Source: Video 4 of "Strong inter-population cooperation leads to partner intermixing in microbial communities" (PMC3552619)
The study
The authors use simulations and engineered communities of budding yeast (Saccharomyces cerevisiae) to test how the ecological interaction between two populations (competition, commensalism or cooperation) affects their arrangement in space as the community grows on a surface.

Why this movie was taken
It is the obligatory commensal case. Two non-mating strains were spread evenly at 1:1, 500 cells/mm2 in total, on agarose minimal medium supplemented with lysine but not adenine. Red (DsRed) cells need lysine, which they take from the medium, and overproduce adenine. Green (YFP) cells need adenine, which only the red cells supply. Top-view fluorescence, 10x objective, 30 °C. The printed clock runs from 4 to about 64 hours, roughly one frame per hour. Both channels are normalised to the same maximum at every time, so brightness does not compare across frames. Blank frames are times when the dish was removed. Scale bar 100 µm.

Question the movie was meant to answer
How do the two populations grow over time, and how are they arranged relative to each other when seen from above?

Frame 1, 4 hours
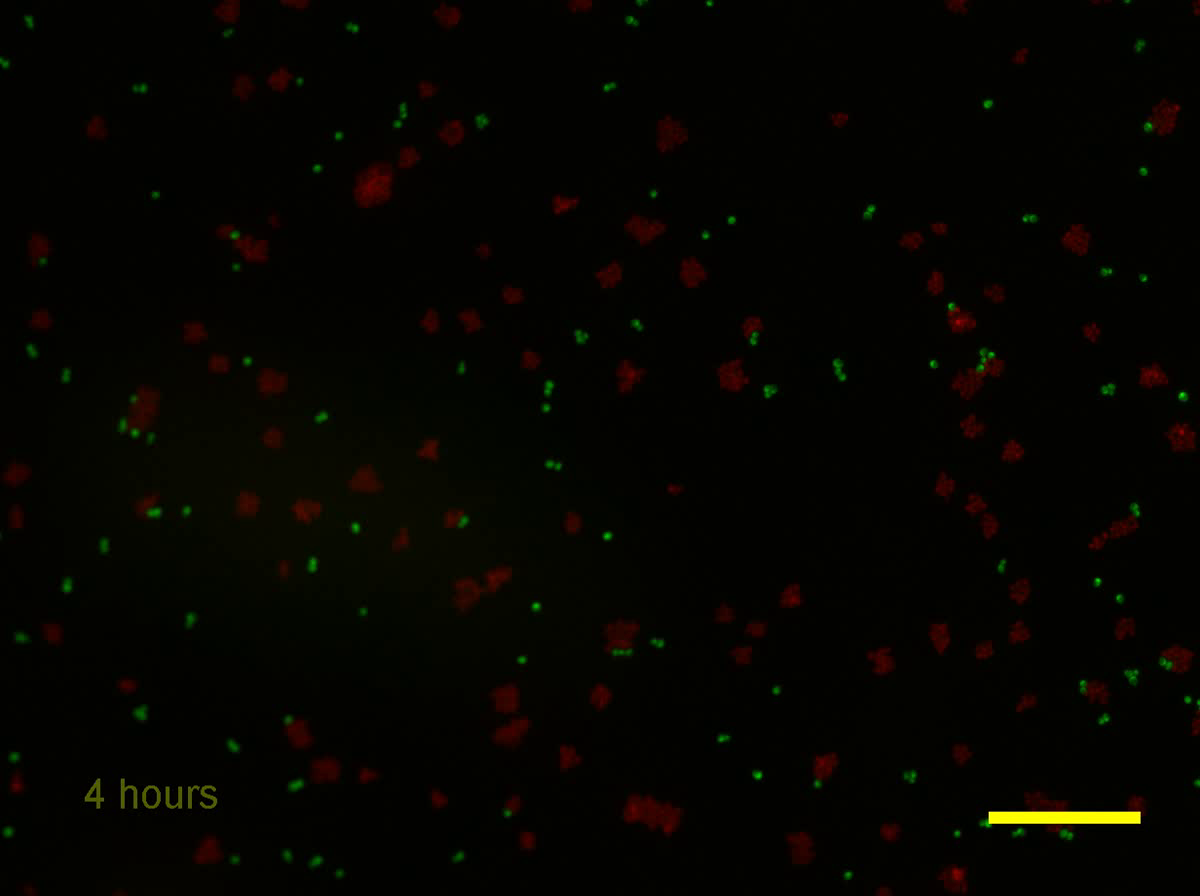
Two strains of budding yeast share an agarose surface in a one-way dependency. The DsRed strain cannot make lysine but takes it from the medium, and it overproduces adenine. The YFP strain cannot make adenine and finds none in the medium, so it can sustain growth only on what the DsRed cells release. Yeast cannot swim; a mother buds off daughters that stay beside her, so each founder becomes a colony that spreads and later piles up. Adenine, by contrast, diffuses through the agarose. The experiment probes whether this dependency shapes where YFP cells multiply relative to their suppliers, and how far behind they lag.

At 4 hours the producers are already growing: most DsRed founders have become small, lobed microcolonies, about 10–20 µm across and probably several to a dozen or more cells each. The YFP cells are still mostly singles, pairs or small clusters, as expected if adenine is scarce; the few divisions may have drawn on stored adenine. The two strains are interspersed, with bare agarose between most founders. Some YFP cells touch a DsRed microcolony while others sit tens of micrometres away, but those in contact are not clearly more numerous yet, so these contacts probably reflect chance seeding.

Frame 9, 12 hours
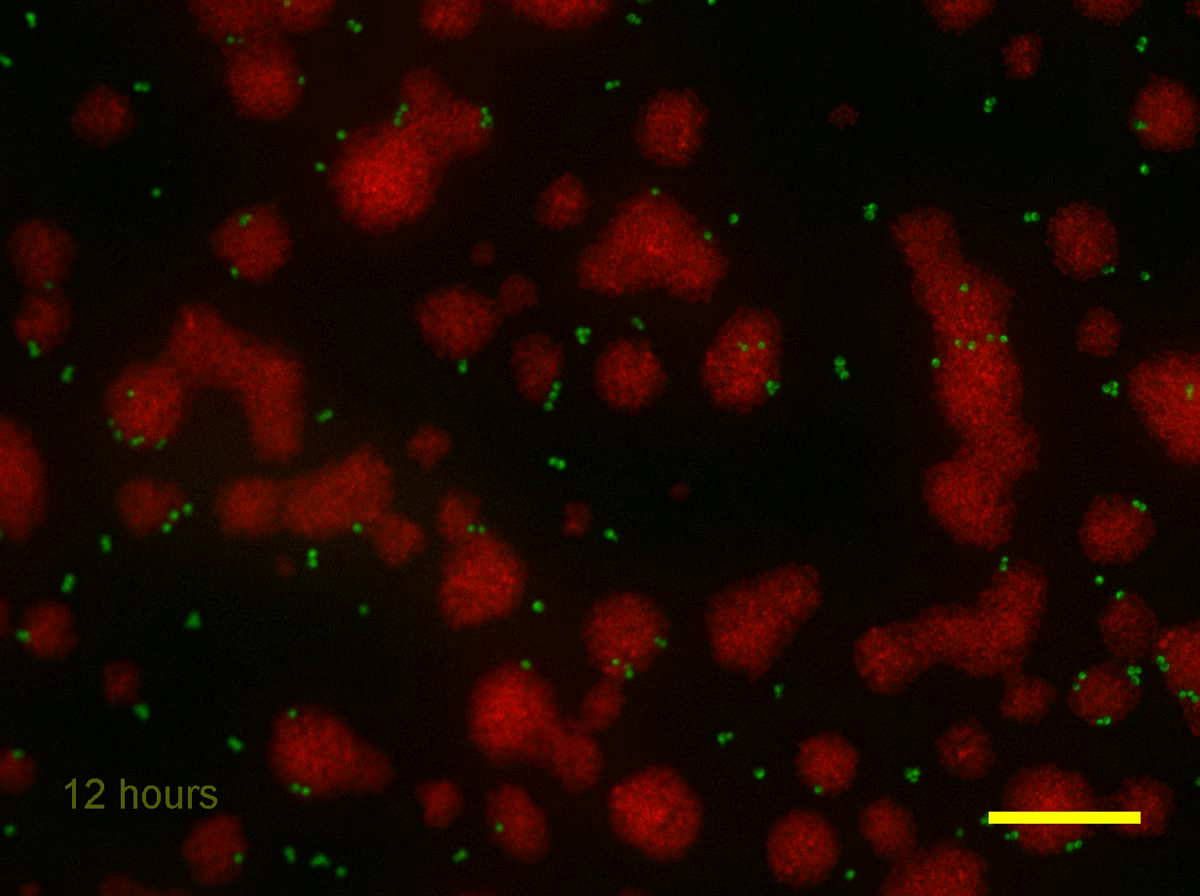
The DsRed producers keep growing on the supplied lysine while the YFP strain is nearly arrested. Typical unmerged DsRed colonies widen from roughly 15–20 µm to 30–50 µm, and the DsRed-covered area rises about eightfold, so their population has doubled about three times, or more if cells are also stacking. Neighbouring colonies fuse into chains and lobed patches, and within this frame the centres of the largest are brightest, so they are probably piling up. A few DsRed founders stay tiny, perhaps damaged or slow to recover.

Most YFP groups hold the same few cells, with only an occasional single becoming a pair. Even those touching producers have not clearly multiplied, so adenine release probably remains too low, or YFP cells are slow to resume division. In related lysine-requiring strains, purine release was undetectable while lysine was in excess (PMC6402699), which would fit this lag. Contact increases because DsRed colonies expand into stationary YFP cells. Budding producers appear to push some YFP clusters apart, leaving separated cells visible within merged colonies. This mixing is therefore mechanical so far, not preferential YFP growth beside suppliers.

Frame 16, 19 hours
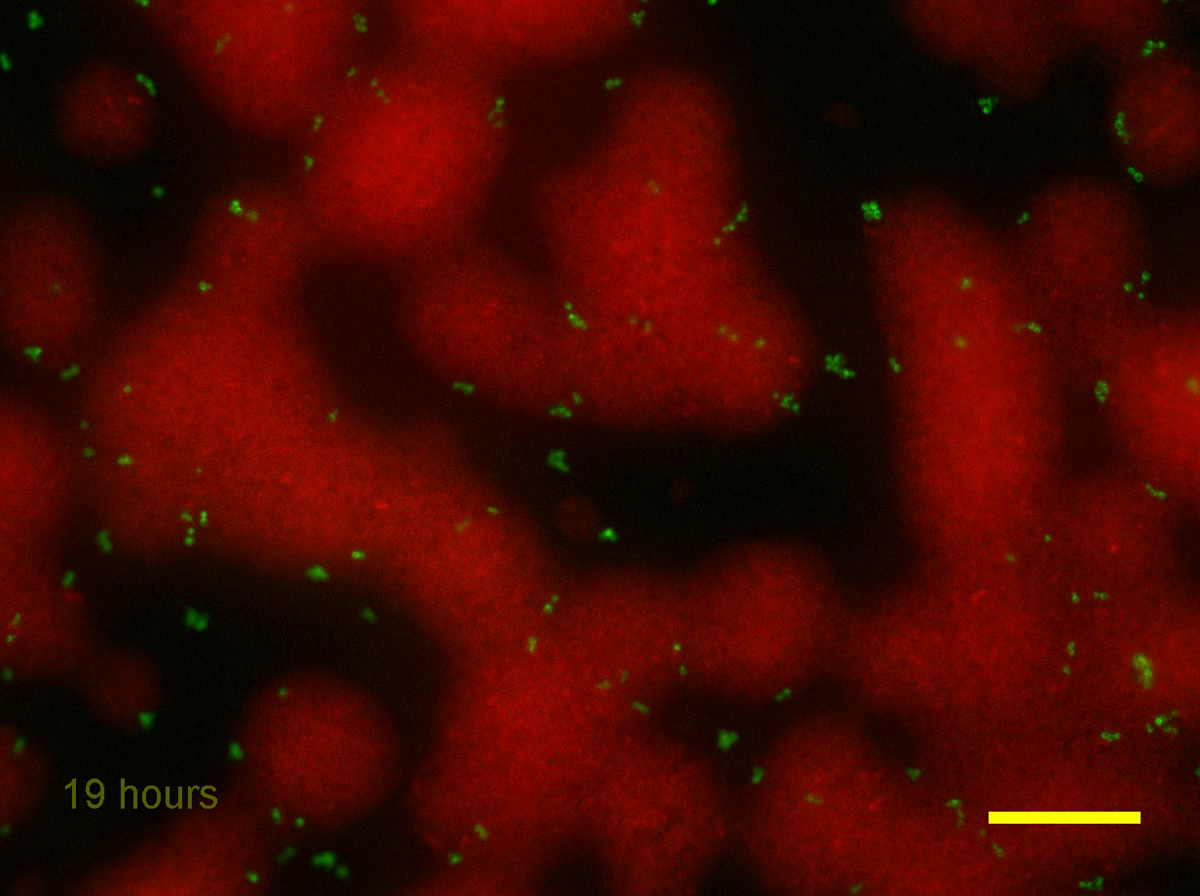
The producers are closing the surface while the YFP strain slowly begins to divide. DsRed colonies merge into broad, branching masses. Isolated ones widen only about 1.5-fold, to roughly 60–100 µm, but growth is probably shifting upward: their interiors lose cell-scale texture and their edges blur, as expected of mounds rising out of focus. Two tiny DsRed founders still barely grow.

Several YFP clusters in the gaps gain cells, from about two to four up to roughly four to eight, or about one doubling in seven hours. Some lie tens of micrometres from a producer, so diffusing adenine is probably reaching them, though still at limiting supply; other YFP cells remain single.

YFP cells deep inside DsRed masses stay as dim, separate spots, probably being buried and perhaps short of other nutrients or space. Those near colony margins are carried outward by expanding producers. Contact alone therefore still does not predict YFP growth.

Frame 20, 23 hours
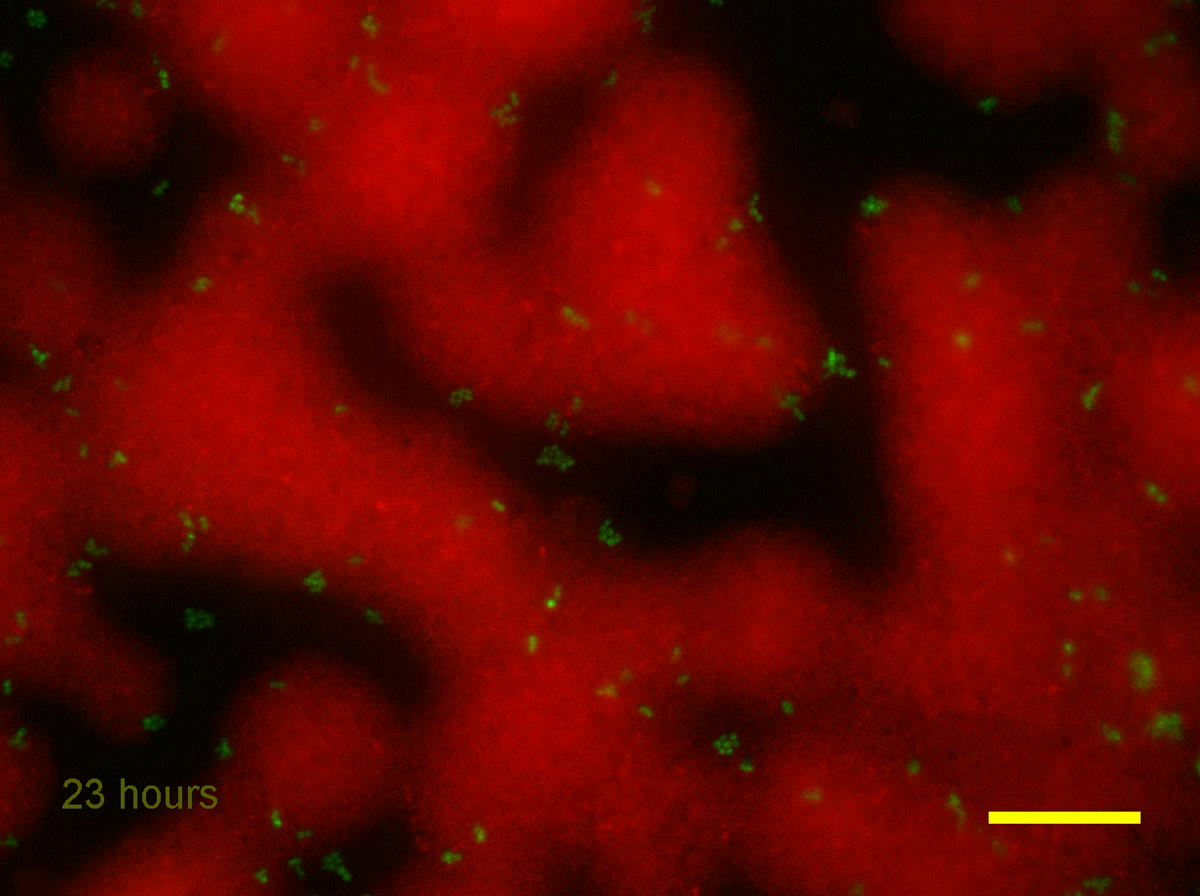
The producers keep spreading, but slowly at their edges, while the YFP strain continues a gradual, adenine-limited growth. Free DsRed margins advance only about 6–12 µm in four hours: a lone colony widens about 1.2-fold, to roughly 105–120 µm, and neighbouring masses fuse as the gaps narrow. Much of the new biomass is probably going upward, though a top view cannot measure height.

Several YFP clusters in the shrinking gaps gain cells, many from about four to six up to six to ten, so they manage up to one doubling. A few beside or within DsRed-rich areas also enlarge, including one at a colony margin, so growth is no longer confined to the gaps. Diffusing adenine probably reaches both places.

Most YFP cells enclosed in thick DsRed masses remain small, blurred spots with no clear increase, consistent with burial, although overlying producers could hide divisions. At free edges, expanding producers push some YFP cells outward and begin to engulf others.

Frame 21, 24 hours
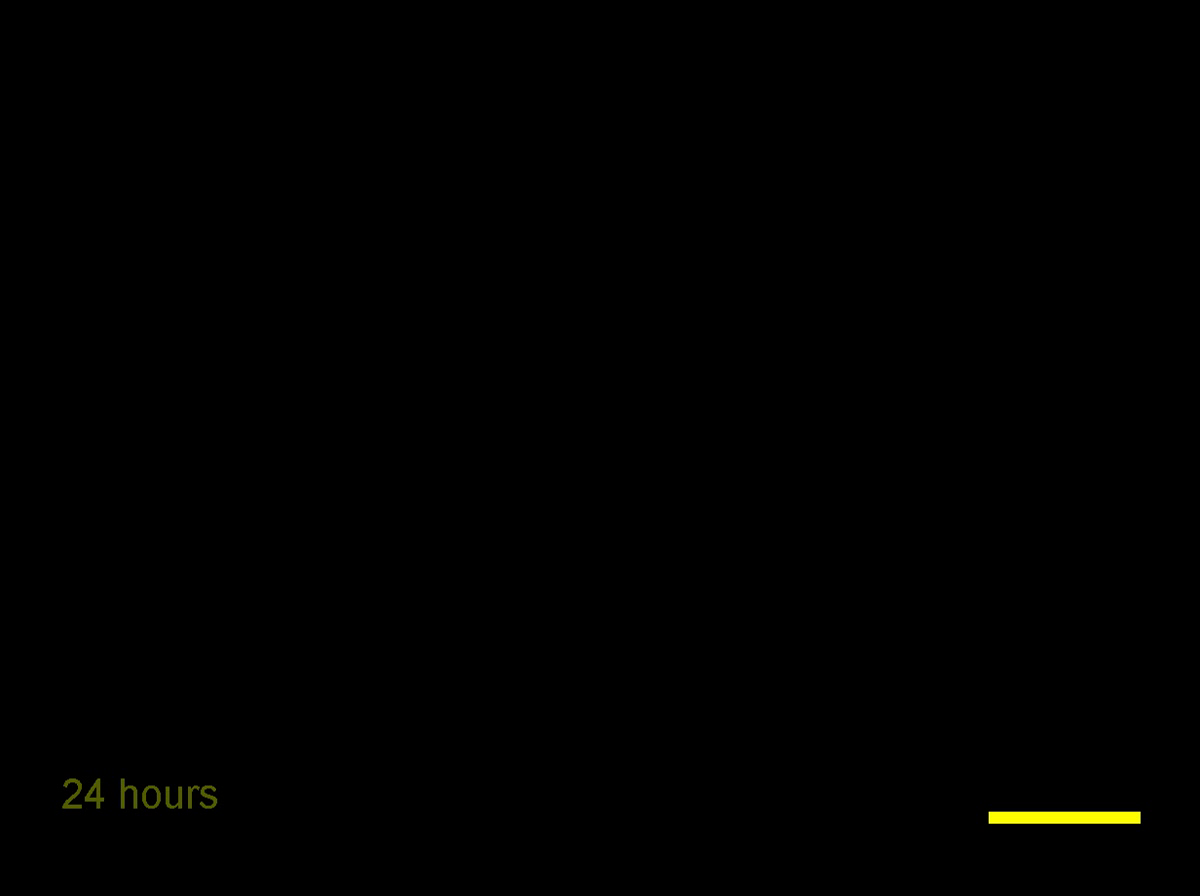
The community cannot be seen at 24 hours: both the DsRed and YFP signals are absent everywhere at once, even where producers were dense an hour earlier. This matches the dish being off the microscope, not any death or loss of fluorescent protein, since no biological process would clear two strains and their reporters from the whole surface within an hour.

The frame therefore says nothing about growth or arrangement. The cells presumably kept living on the agarose, with the producers creeping into the remaining gaps and the YFP clusters still dividing slowly on released adenine, but if the dish left 30 °C their growth may have slowed. At the earlier pace of up to one doubling in four hours, an hour would add few YFP cells. The next visible frame should be compared with 23 hours, allowing for a possible shift of the field when the dish was replaced.

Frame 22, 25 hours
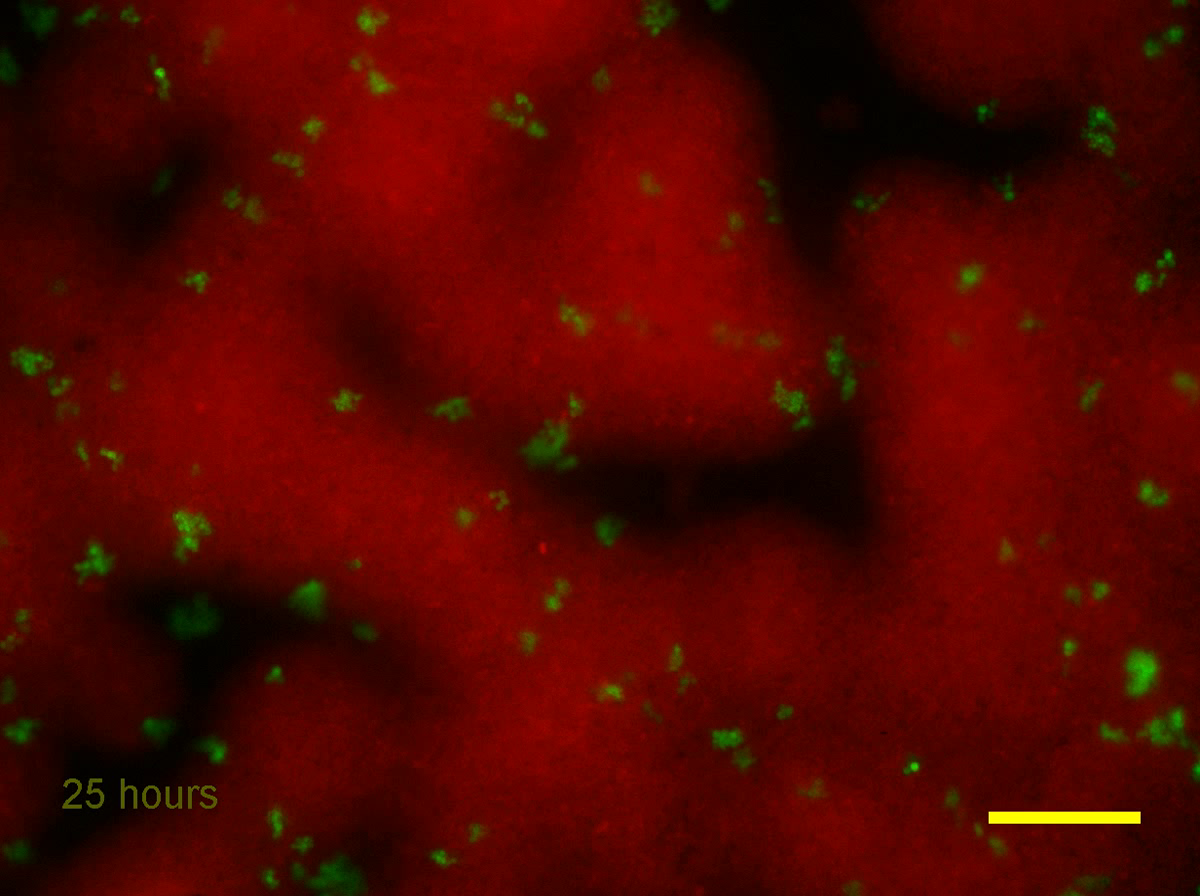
The community survived the blank hour and looks as if it grew more than the clock allows: the DsRed producers form nearly continuous masses around a few bare gaps, and the YFP strain is clearly living on released adenine. The YFP cells now form many lobed clusters, commonly 15–25 µm across and a few 30–40 µm, so the larger ones probably hold tens of cells. Their total outlined area is about 1.6 times that at 23 hours, whereas it had been rising only about a tenth per hour, and bare agarose falls from about 16% to 9% of the view. The colonies sit in the same places, so the field did not move. Part of the jump is probably a change of focus that blurs edges and brings raised cells into view. Some clusters seem to have gained several-fold in cells, however, so the interruption may have lasted longer than the clock suggests; the movie cannot settle this.

Several YFP clusters are sharp within DsRed areas but blurred in the gaps, as expected if the focal plane now sits above the agarose, near the mound surfaces. Some YFP clusters were therefore probably lifted by growing producers, while the faint spots elsewhere are probably buried. The largest clusters occur both at gap margins and within DsRed-rich areas, so adenine probably reaches both.

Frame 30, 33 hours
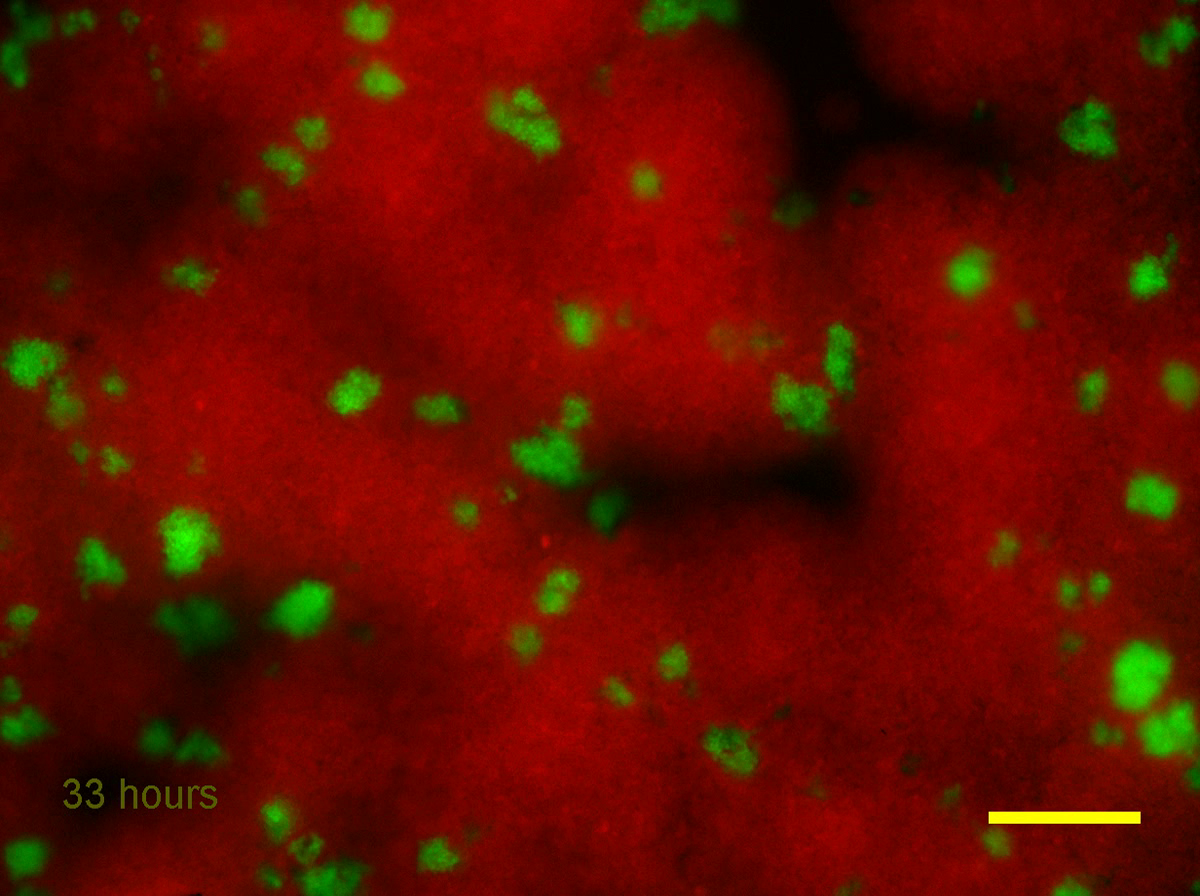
The YFP strain now has enough adenine to grow steadily into compact colonies at sites it already occupied. Many well-lit clusters widen from about 20–30 to 35–50 µm, a two- to threefold gain in area, so they probably manage at least one doubling. Lobed groups fill in or fuse because daughters stay beside their mothers. The brightest clusters show little DsRed signal, suggesting that YFP cells form solid plugs reaching near the mound surface.

Growth is uneven: several small clusters stay small or fade relative to others in the same frame, so producers have probably overgrown them. Clusters at gap edges and amid producers both grow, still consistent with diffusing adenine.

Producers narrow the remaining gaps and close several, but free edges advance only about 10–15 µm in eight hours, slower than before. They may be running short of nutrients or building upward; if lysine is depleting, starvation might raise adenine release, but the movie cannot test this.

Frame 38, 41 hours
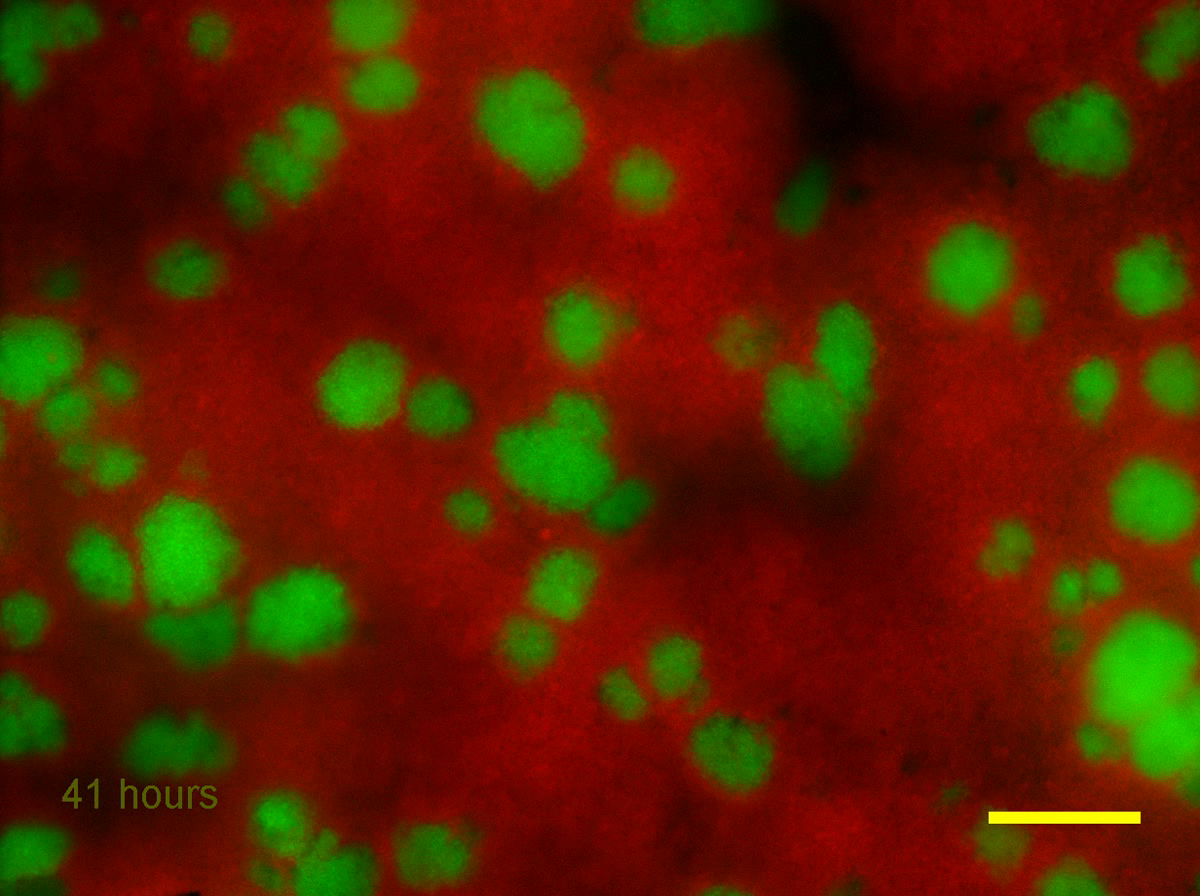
The YFP strain now grows fast, so adenine supply has probably improved, perhaps because so many producers surround each cluster. Most visible clusters widen steadily to about 1.5–1.8 times their former diameter, from roughly 35 to 60 µm for mid-sized ones and 20 to 35–40 µm for small ones. That is about a threefold gain in area over eight hours, faster than in the previous eight, and more in cells if the clusters also thicken.

Daughters stay with their mothers, so ragged groups round up into solid domes and close neighbours meet or fuse. Almost all growth is at existing sites, giving YFP patches set in a DsRed matrix rather than fine mixing. Several small clusters that looked overgrown at 33 hours now enlarge, so they were slow rather than lost; a few stay faint, probably buried.

Producers largely close the central gap, partly with an expanding YFP cluster. The last large bare gap, where three producer masses meet, loses about half its area as the producers creep inward by only several micrometres per margin and blur over its narrow arm. Lateral producer spread is therefore slow but not over.

